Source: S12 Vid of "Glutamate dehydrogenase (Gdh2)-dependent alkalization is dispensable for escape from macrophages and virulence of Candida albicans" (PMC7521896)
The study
The authors ask what the mitochondrial enzyme Gdh2, which releases ammonia from glutamate, does in the fungus Candida albicans, and whether it matters for the pH around the fungus, its growth form and its encounters with macrophages and hosts.

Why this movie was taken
It follows one encounter between a gdh2-/- (strain CFG279) fungal cell and a RAW264.7 mouse macrophage. Fungal cells were labelled with pHrodo Red, which is brighter at lower pH, coated with anti-Candida antibody and added to macrophages in HBSS (pH 7.4) at 37°C and 5% CO2. Grey is DIC; colour is pHrodo, displayed with a rainbow intensity scale (no colour key in the frames). The macrophages themselves are not labelled. Brightness can also depend on focus. Single panel, 20X objective. The printed clock runs from 0 to 720 min over 361 frames, 2 min apart. Scale bar 10 µm. The fungus-to-macrophage ratio is not stated for this movie.

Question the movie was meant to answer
How does the pHrodo signal of a single fungal cell change over time during its encounter with a macrophage, and what do the fungal cell and the macrophage do meanwhile?

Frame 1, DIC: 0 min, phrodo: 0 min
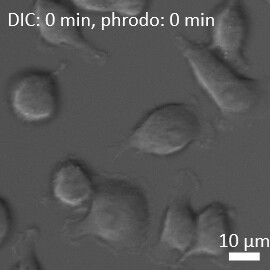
RAW264.7 macrophages are phagocytes that crawl by actin-driven protrusion and use Fc receptors to grip antibody-coated particles such as these opsonised *Candida albicans* cells. In macrophages generally, the membrane closes around the particle, and the new phagosome acidifies as V-ATPase pumps in protons and lysosomes fuse with it. pHrodo on the fungal cell should therefore brighten after uptake, from a weak signal at the pH 7.4 of the medium. *C. albicans* can resist by switching from yeast to hyphae, and ammonia released from amino acids has been proposed to neutralise its compartment. This fungus lacks Gdh2, so the movie asks whether its surroundings acidify and stay acidic, and whether it can still form a hypha without that ammonia source.

For now the encounter has not visibly begun. The macrophages look alive and motile: several are elongated or spread, with thin ruffled lamellipodia and trailing retraction fibres, while two are rounder and less spread. Those round cells, about 12–14 µm across, are too large to be yeast, which typically measure about 5 µm. No fungal cell or pHrodo signal is evident, so the target is probably outside the field or out of focus, or too dim at neutral pH to show.

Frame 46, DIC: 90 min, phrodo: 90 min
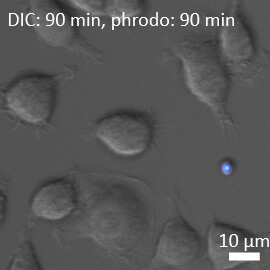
The fungal cell has now come within reach of the macrophages but is still free. A compact yeast about 3–4 µm across, with no visible germ tube, first appears at 68 min, then shifts roughly 15 µm by 90 min. *C. albicans* has no motility of its own, so currents or settling probably carried it in, supporting the earlier guess that the target was out of view.

Its weak pHrodo signal is present from the first frame, before any macrophage reaches it, so it is best read as the dye's baseline in near-neutral medium, not phagosome acidification. At 80 min a thin process from an elongated neighbouring macrophage appears to brush the yeast, which then drifts on without being held and without brightening. A passing touch therefore neither secures the yeast nor changes the pHrodo baseline; the brighter centre at 90 min flickers between frames and may simply reflect focus or tumbling.

The macrophages keep remodelling actin without clearly homing on the yeast. The central one extends a long protrusion by 30 min, withdraws it by 44 min, and ends about 13 µm farther from where the yeast now lies, rounded and fringed with fine filopodia or retraction fibres. This looks like exploratory crawling; Fc receptors can engage only on contact.

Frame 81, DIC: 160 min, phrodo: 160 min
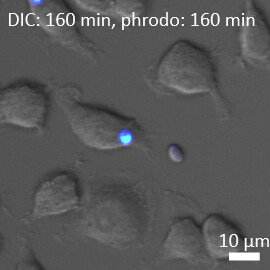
The macrophage has captured the yeast and has probably enclosed it in a phagosome that acidifies almost at once. Passive drift brings the yeast about 17 µm closer by 102 min, and at 104 min a thin process appears to touch it without holding it. It rests against the fringed margin by 112 min, as the macrophage stretches toward it, consistent with Fc receptors gripping the antibody coat and driving local actin growth. By 116–118 min the fungus lies within the macrophage outline, with a ruffle thrown out beyond it, and it stays there, though closure of the membrane cannot be seen directly.

pHrodo is weak at contact, more than doubles between 114 and 116 min, then holds and rises only slightly more by 160 min. A step this quick, at the moment of engulfment, fits enclosure followed by fast proton pumping; the slower rise fits continued lysosome fusion, although focus may contribute. The best comparison is this same yeast while free, because a second, unbound yeast nearby carries several-fold less signal than this one did before capture and is probably less heavily labelled.

The captured fungus remains rounded, without a visible hypha. The macrophage still crawls, now extending a protrusion away from the second yeast.

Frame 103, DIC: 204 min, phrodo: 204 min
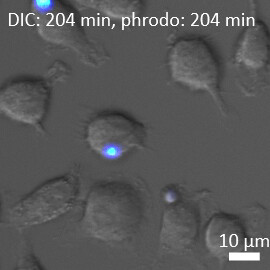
The macrophage retains the yeast in a compartment that probably stays acidic, but acidification no longer visibly deepens. pHrodo keeps a similarly bright core from 160 to 190 min, suggesting that proton pumping roughly balances leak and any neutralisation by the fungus. The dimmer, blurred signal at 196 min is best read as the fungus leaving focus, because the bright core returns by 204 min. At the field's upper edge, another macrophage-associated fungus also glows strongly, supporting acidification after uptake.

The macrophage withdraws its long protrusion by 168 min and rounds up, leaving fine filopodia or retraction fibres. Its cargo stays at the periphery, shifting along the cell margin. The signal looks oval at 204 min, but this could be rotation or focus; no hypha is evident.

The second yeast stays dim while drifting, even passing close to this macrophage at 190 min. By 204 min it meets the ruffled edge of a neighbour, perhaps beginning a second capture; its still-weak signal gives no sign of acidification yet.

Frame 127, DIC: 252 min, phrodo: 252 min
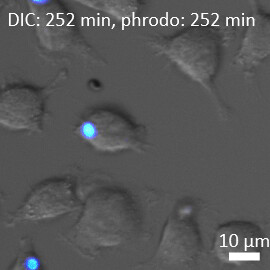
The macrophage still holds the *gdh2-/-* yeast in an acidic compartment, with no sign that it has acidified further. The brightest pHrodo core, small at 204 min, fills most of the yeast by 228 min and stays that way to 252 min, but the whole signal over the yeast only returns to about its 160–190 min level while the blurred halo tightens. Better focus explains that more simply than a falling pH. There is equally no sustained fall to suggest that the fungus is neutralising its surroundings.

The compartment shifts about 6 µm around the cell margin by 220 min, then more slowly to one end. The macrophage body barely travels, so this is probably cytoskeletal transport or rotation of the cell. The fungus is at most slightly oval, with no hypha.

The second yeast stays dim after nearly 50 min beside its macrophage, whereas the first brightened within minutes of contact, on engulfment. It is probably bound but not enclosed, suggesting that contact alone does not raise pHrodo, although it was also much the dimmer of the two while free and may carry less dye. Another bright fungus, with a macrophage at the lower edge, again links strong signal to uptake.

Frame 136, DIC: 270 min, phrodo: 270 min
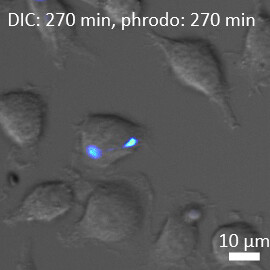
The macrophage has probably begun drawing pHrodo-labelled material out of the phagosome into a second acidic compartment. At 256 min the yeast's signal shows a short tail pointing into the cell. At 258 min a thin thread leads toward a new spot about 13 µm away, at the opposite end of the macrophage, and the yeast's own signal has fallen by about a third. The spot doubles in signal by 260 min, becomes teardrop-shaped and is locally brighter than the yeast by 264 min, with the thread still faintly present at 270 min.

A hypha growing at that moment cannot explain this, since 13 µm in two minutes is far beyond fungal tip growth. In other macrophages, kinesin draws long tubules from phagolysosomes as they break down into lysosomes (PMC9813420), which suits this speed. A second possibility is a fresh capture: at 258 min DIC shows a round body about 3–4 µm across at the spot, absent at 256 min, which could be a vacuole receiving dye or a small second fungal particle. The thread and the yeast's simultaneous dimming favour transfer, though a focus change could mimic the dimming.

The yeast's dimming therefore need not mean neutralisation. Meanwhile a separate yeast-sized body with no detectable pHrodo drifts past the macrophage's other flank from 252 min without being caught. The macrophage spreads, and the still-oval yeast shifts about 8 µm with it.

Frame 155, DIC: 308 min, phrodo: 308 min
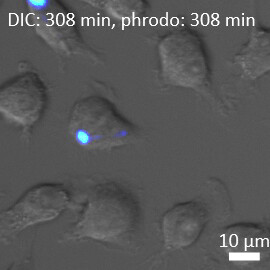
The macrophage keeps the yeast and the second compartment linked, but the pHrodo balance between them has shifted back. The distal spot fades steadily, to about half its peak by 298 min and roughly a fifth by 308 min. The yeast becomes more compact from 302 min, although its total signal rises only slightly. This modest recovery argues against lasting neutralisation of the phagosome.

The spot stays about 13 µm away instead of travelling back, so it does not simply rejoin the phagosome. Its dye may be dispersing, being degraded or losing acidity; some could return along the thread, but no flow direction is visible. A focus shift could add to both changes. As the label fades, DIC shows no yeast-like body at the spot, which weakens the idea that it was a second captured fungus. The thread, though patchy, has lasted about 50 min, suggesting a stabilised or repeatedly fed tubule.

The macrophage ruffles at the end opposite the spot, then its body shifts several micrometres, leaving the spot in its tapered end. The yeast shows no hypha. The second yeast is last seen at its macrophage's margin at 298 min and is gone at 300 min, when a bright body appears within that cell's outline. That could be the yeast just engulfed or simply the nucleus coming into focus; no pHrodo rise accompanies it.

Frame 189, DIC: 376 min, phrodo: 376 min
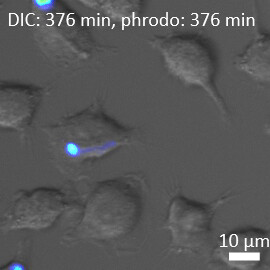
The phagosome still holds the *gdh2-/-* yeast at low pH: pHrodo fills the fungal core throughout, with no sustained fall to suggest neutralisation. The extension that was patchy at 308 min becomes nearly continuous by 354–376 min as its distal spot evens out, suggesting that labelled material has spread along one acidic compartment, although focus could also fill the gaps.

The extension has stayed about 13–15 µm long and fairly straight for nearly two hours while moving with the yeast through the macrophage's shape changes. That steadiness could suit a hypha that formed earlier, with dye filling the phagosome around it, but three things argue against one. It does not clearly lengthen; DIC shows no fungal wall along it; and in a companion movie of the same mutant strain in the same medium, hyphae grow out unlabelled and are plain in DIC. A stable membrane tubule is the likelier reading.

The macrophage stays alive and motile. It extends, rounds up by 330 min leaving retraction fibres, extends and contracts again, then flattens into a broad thin lamella by 364–376 min, with no sign of fungal escape.

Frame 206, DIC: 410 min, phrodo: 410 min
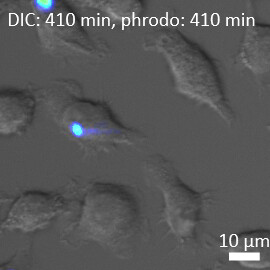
The macrophage keeps the *gdh2-/-* yeast in an acidic compartment while its extension loosens from one smooth line into several faint strands. It broadens and looks streaked from about 392 min, and by 410 min a separate strand lies roughly 2 µm to one side of the main one, both dim against the yeast. A single rigid hypha should not split like this within minutes, so the change favours a bundle of membrane tubules or a row of acidic vesicles, probably held along microtubules. Label lining a hypha slightly out of focus remains possible, since DIC still shows no fungal wall. The overall reach stays near 14 µm, so there is no sign of growth.

The macrophage pulls in its broad lamella by 392–398 min, then repolarises, pushing a ruffled lamella toward a neighbouring macrophage by 404 min. The yeast rides along, shifting about 8 µm by 410 min, and the extension points into the tapered rear. pHrodo on the yeast holds steady, giving no hint of neutralisation or escape.

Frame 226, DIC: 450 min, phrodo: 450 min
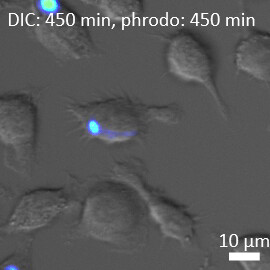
The macrophage keeps the *gdh2-/-* yeast acidic while its labelled extension behaves more like flexible membrane than a growing hypha. At 416 min a separate spot lies about 5 µm from the main strand, fading by 430 min, probably a dye-carrying vesicle that dispersed or left focus. The remaining strands broaden by 436 min, then gather by 444–450 min into a shallow curve along the cell margin. Acidic tubules or vesicles pressed aside as the cell rounds could do this. A bent hypha remains possible, since macrophages elsewhere can fold hyphae, but the reach is still about 14 µm.

Steady pHrodo across the yeast, nearly five hours after it first became strong, shows no sustained neutralisation.

The macrophage reverses polarity: it withdraws its earlier lamella and tapered rear by about 430–436 min, ruffles on a new side, then extends a protrusion away from the yeast by 450 min. A neighbour's long protrusion nearly reaches it at 444 min and pulls back, with no visible transfer of cargo.

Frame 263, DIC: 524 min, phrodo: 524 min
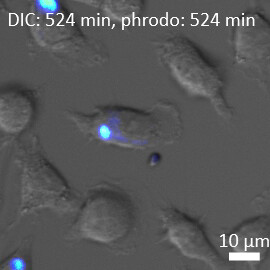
The macrophage is probably spreading labelled material from the yeast's phagosome into a wider network of acidic tubules or vesicles. Until about 488 min the label runs mainly as one band along the cell margin. From 500–512 min a second diffuse patch grows on the other side of the yeast, and by 524 min it reaches about 6 µm into the cell, while the original band thins and breaks up. Two diverging, patchy paths further favour macrophage membrane over a single hypha, though a focus shift could reveal existing label. The original reach is still near 14 µm.

pHrodo on the *gdh2-/-* yeast stays strong and, within frame-to-frame variation, as high as at any time since capture. A free yeast, present by 462 min, remains dim though well focused, as expected in near-neutral medium, but it is several-fold dimmer than the captured yeast was before contact, so unequal dye loading limits the comparison. It also shows no germ tube, so the captured cell's apparent lack of a hypha cannot simply be credited to the phagosome.

The macrophage withdraws its protrusion by 462 min, stays rounded, then spreads a broad lamella by 524 min. The free yeast drifts irregularly to within a few micrometres, without clear contact.

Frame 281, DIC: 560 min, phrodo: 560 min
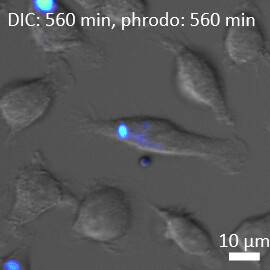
The macrophage has polarised for sustained crawling and carries the *gdh2-/-* yeast in its rear half. Its broad lamella advances about 20 µm by 560 min while the trailing end moves only a few micrometres, so the cell stretches to about 50 µm, leaving fine retraction fibres. The yeast shifts about 6 µm in the same direction, so its phagosome probably follows the cell body rather than the leading edge.

The labelled material follows without extending into the new protrusion. The longer band still reaches about 14 µm, while the second patch touches the opposite margin at 530 min, fades and breaks up, then appears as scattered spots by 560 min. This reshaping favours acidic tubules or vesicles held near the cell centre over a growing hypha, though focus may contribute.

pHrodo on the captured yeast stays strong, with no clear neutralisation or escape. The free yeast drifts to within about 3 µm of the macrophage's flank, still dim, ungerminated and uncaptured; the macrophage's advance does not turn toward it.

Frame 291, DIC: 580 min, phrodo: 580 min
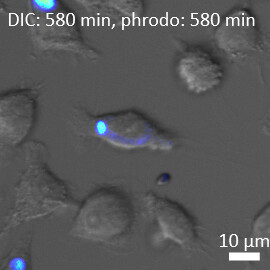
The macrophage abandons its advance and recoils, taking the *gdh2-/-* yeast with it. Its protrusion thins until the cell is about 60 µm long at 574-576 min, then the front retracts roughly 30 µm by 580 min. Front adhesions probably let go under actomyosin tension, leaving fine retraction fibres while the rear stays attached. The yeast moves about 7 µm rearward, with pHrodo still strong.

The labelled material now does extend forward: a separate patch persists from 570 min, about 19 µm from the yeast at 576 min. After recoil, label curves around an unlabelled oval area, probably the nucleus, and trails faintly into the retracting process. Such branching and bending further favours perinuclear acidic tubules or vesicles over a single stiff hypha.

The free yeast tumbles about 10 µm away, still dim and without a germ tube. A neighbouring macrophage without visible label rounds up with a knobbly surface by 574 min; mitotic entry, simple retraction or early death remain possible.

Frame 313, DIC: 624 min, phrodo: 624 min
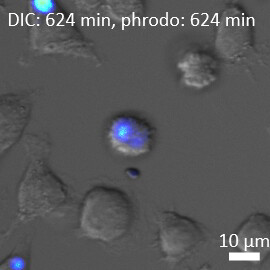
The macrophage gives up its spread, adherent state and rounds up abruptly, still holding the *gdh2-/-* yeast. It remains a spindle about 40 µm long until 610 min, becomes a knobbly cell with short spikes by 616 min, and is a compact sphere about 15 µm wide by 624 min. Adhesions have probably released while cortical actomyosin contracted, leaving surplus membrane as folds or blebs. Mitotic entry and early apoptosis both fit; ballooning typical of lytic death is not visible, nor is a piercing hypha.

The label curls more tightly around the cell centre at 616 min, as flexible membrane would. By 624 min pHrodo on the yeast looks dimmer and spread out, but rounding probably lifts it out of focus, so neutralisation or dye release cannot be inferred.

The neighbour without visible label, rounded since about 574 min, becomes notched without clearly dividing, so rounding need not depend on fungal cargo. The free yeast comes within 1–2 µm of the macrophage's flank at 610 min, then drifts away uncaptured and dim.

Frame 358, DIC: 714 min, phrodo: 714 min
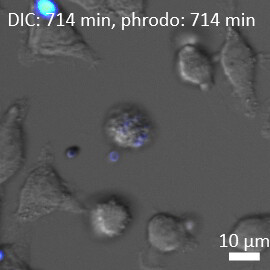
The macrophage has lost its yeast and has probably died by membrane rupture. The *gdh2-/-* yeast, intensely bright, bulges from the rounded cell at 650 min and from about 656 min sits just outside, still bright and joined to it by a faint labelled strand. For some 16 min it was therefore probably still sealed in acidic host membrane, such as a bleb or extruded phagosome, because medium at pH 7.4 should have dimmed the dye.

That acidity collapses within a single 2-min step. Between 672 and 674 min the yeast's signal falls about tenfold, to a faint, sharply focused ring roughly 1 µm away. In the same step the label inside the macrophage halves, the strand vanishes and the cell turns more granular, while a bright fungus in another macrophage does not change. The simplest reading is that host membranes became leaky at once, so every connected proton gradient was lost; slow ammonia neutralisation would not be so abrupt.

The bright yeast supports focus loss behind the 624 min dimming. Its bare round outline argues strongly that the labelled extension was not a hypha.

The macrophage stays immobile, with scattered label spots, probably residual dye-bearing vesicles. The rounded unlabelled neighbour blebs without dividing or respreading, and another rounds up by 700 min, so prolonged HBSS starvation may contribute. The released yeast shows no germ tube by 714 min; its viability is unknown.

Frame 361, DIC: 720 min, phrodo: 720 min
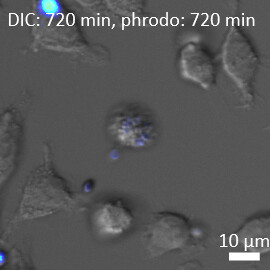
The former host macrophage stays round, granular and non-protrusive, with no sign of recovering its grip on the yeast or the substrate, as expected if its membranes gave way at 674 min. No death dye is present to confirm that. The few label spots inside it hold their places, probably as residual dye-bearing vesicles, but they are so dim that their pH cannot be judged.

The released *gdh2-/-* yeast remains beside it, dim and without a germ tube. Its ring fills in slightly by 720 min, most likely through focus, and pHrodo does not recover, as expected for a fungus now bathed in near-neutral medium. The free yeast drifts about 12 µm to the edge of a triangular neighbour, still dim.

The two neighbours that rounded earlier, the blebbing one and the broad one that drew up by 700 min, stay rounded. Another macrophage near the lower edge, compact only at 714 min, flattens and spreads a thin margin again, so brief rounding there was ordinary motility. The upper macrophage pushes out a broad lamella while its fungus stays bright, so acidic cargo and starvation have not disabled every cell.

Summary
RAW264.7 macrophages capture antibody-coated particles and acidify the phagosome around them, which brightens pHrodo on the enclosed fungus. Here a weakly labelled, free *gdh2-/-* yeast (from 68 min) drifted to a macrophage, rested against it by 112 min and lay within its outline by 116–118 min. pHrodo more than doubled between 114 and 116 min and was strong by 160 min, consistent with proton pumping and lysosome fusion. Apart from dips at 194–202 and 258–264 min and blurring as the cell rounded, possibly all focus, it stayed strong for about nine hours while the macrophage crawled, spread and recoiled. From 256 min faint label extended about 14 µm from the yeast, then split, bent and scattered, probably as acidic tubules or vesicles. The macrophage rounded abruptly at 616–624 min. The bright yeast bulged out at 650 min and lay outside by about 656 min. Between 672 and 674 min its signal fell about tenfold and the host's own label halved. The host ended round and granular, probably dead. No hypha was evident.

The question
Partly answered. For this one encounter the course is clear: pHrodo is weak before contact (68–112 min), jumps at engulfment (116 min), is largely sustained (160–620 min), persists outside the cell (656–672 min) and is lost in one step at 674 min. The fungus stays yeast-form, while the macrophage remains motile for hours, then rounds, expels it and probably ruptures. The same yeast before contact is the best control; other free yeasts are several-fold dimmer even so, and probably carry less dye. The movie cannot give actual pH, since there is no colour key and focus varies, and membrane closure is not seen directly. It has no wild-type cells; in a companion wild-type movie phagosomes also stay bright to 222 min, so sustained brightness here cannot be credited to losing Gdh2.

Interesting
1. Labelled material spreads from the phagosome (256–580 min). This could be tubules carrying dye or fungal fragments, as when phagolysosomes break down into lysosomes elsewhere (PMC9813420). A round body seen in DIC at the new spot at 258 min leaves a brief second capture possible. I am fairly confident it is not a hypha, less so about its identity. Test: image LAMP1 and tubulin markers with a pH-insensitive fungal dye, adding nocodazole.

2. The expelled yeast stays bright for about 16 min, then it and the host lose signal together (672–674 min) while a fungus in another macrophage does not. Host membrane rupture abolishing proton gradients fits best; confidence is moderate to high for loss of integrity, lower for the kind of death. Test: a membrane marker, a membrane-impermeant stain and a death dye, imaged in z.

3. Neither this yeast nor a free one visible from 462 min forms a germ tube, yet in a companion movie many cells of the same strain make long hyphae in the same medium within about 2–4 h. The mutation and medium therefore do not by themselves forbid filamentation; poor viability, labelling or cell-to-cell variation could. Other work found that hyphae can start in acidic phagosomes and that ammonia is unlikely to set phagosome pH (PMC6134096), though this is disputed (PMC3953444). Test: wild type, mutant and complemented strains with viability staining.

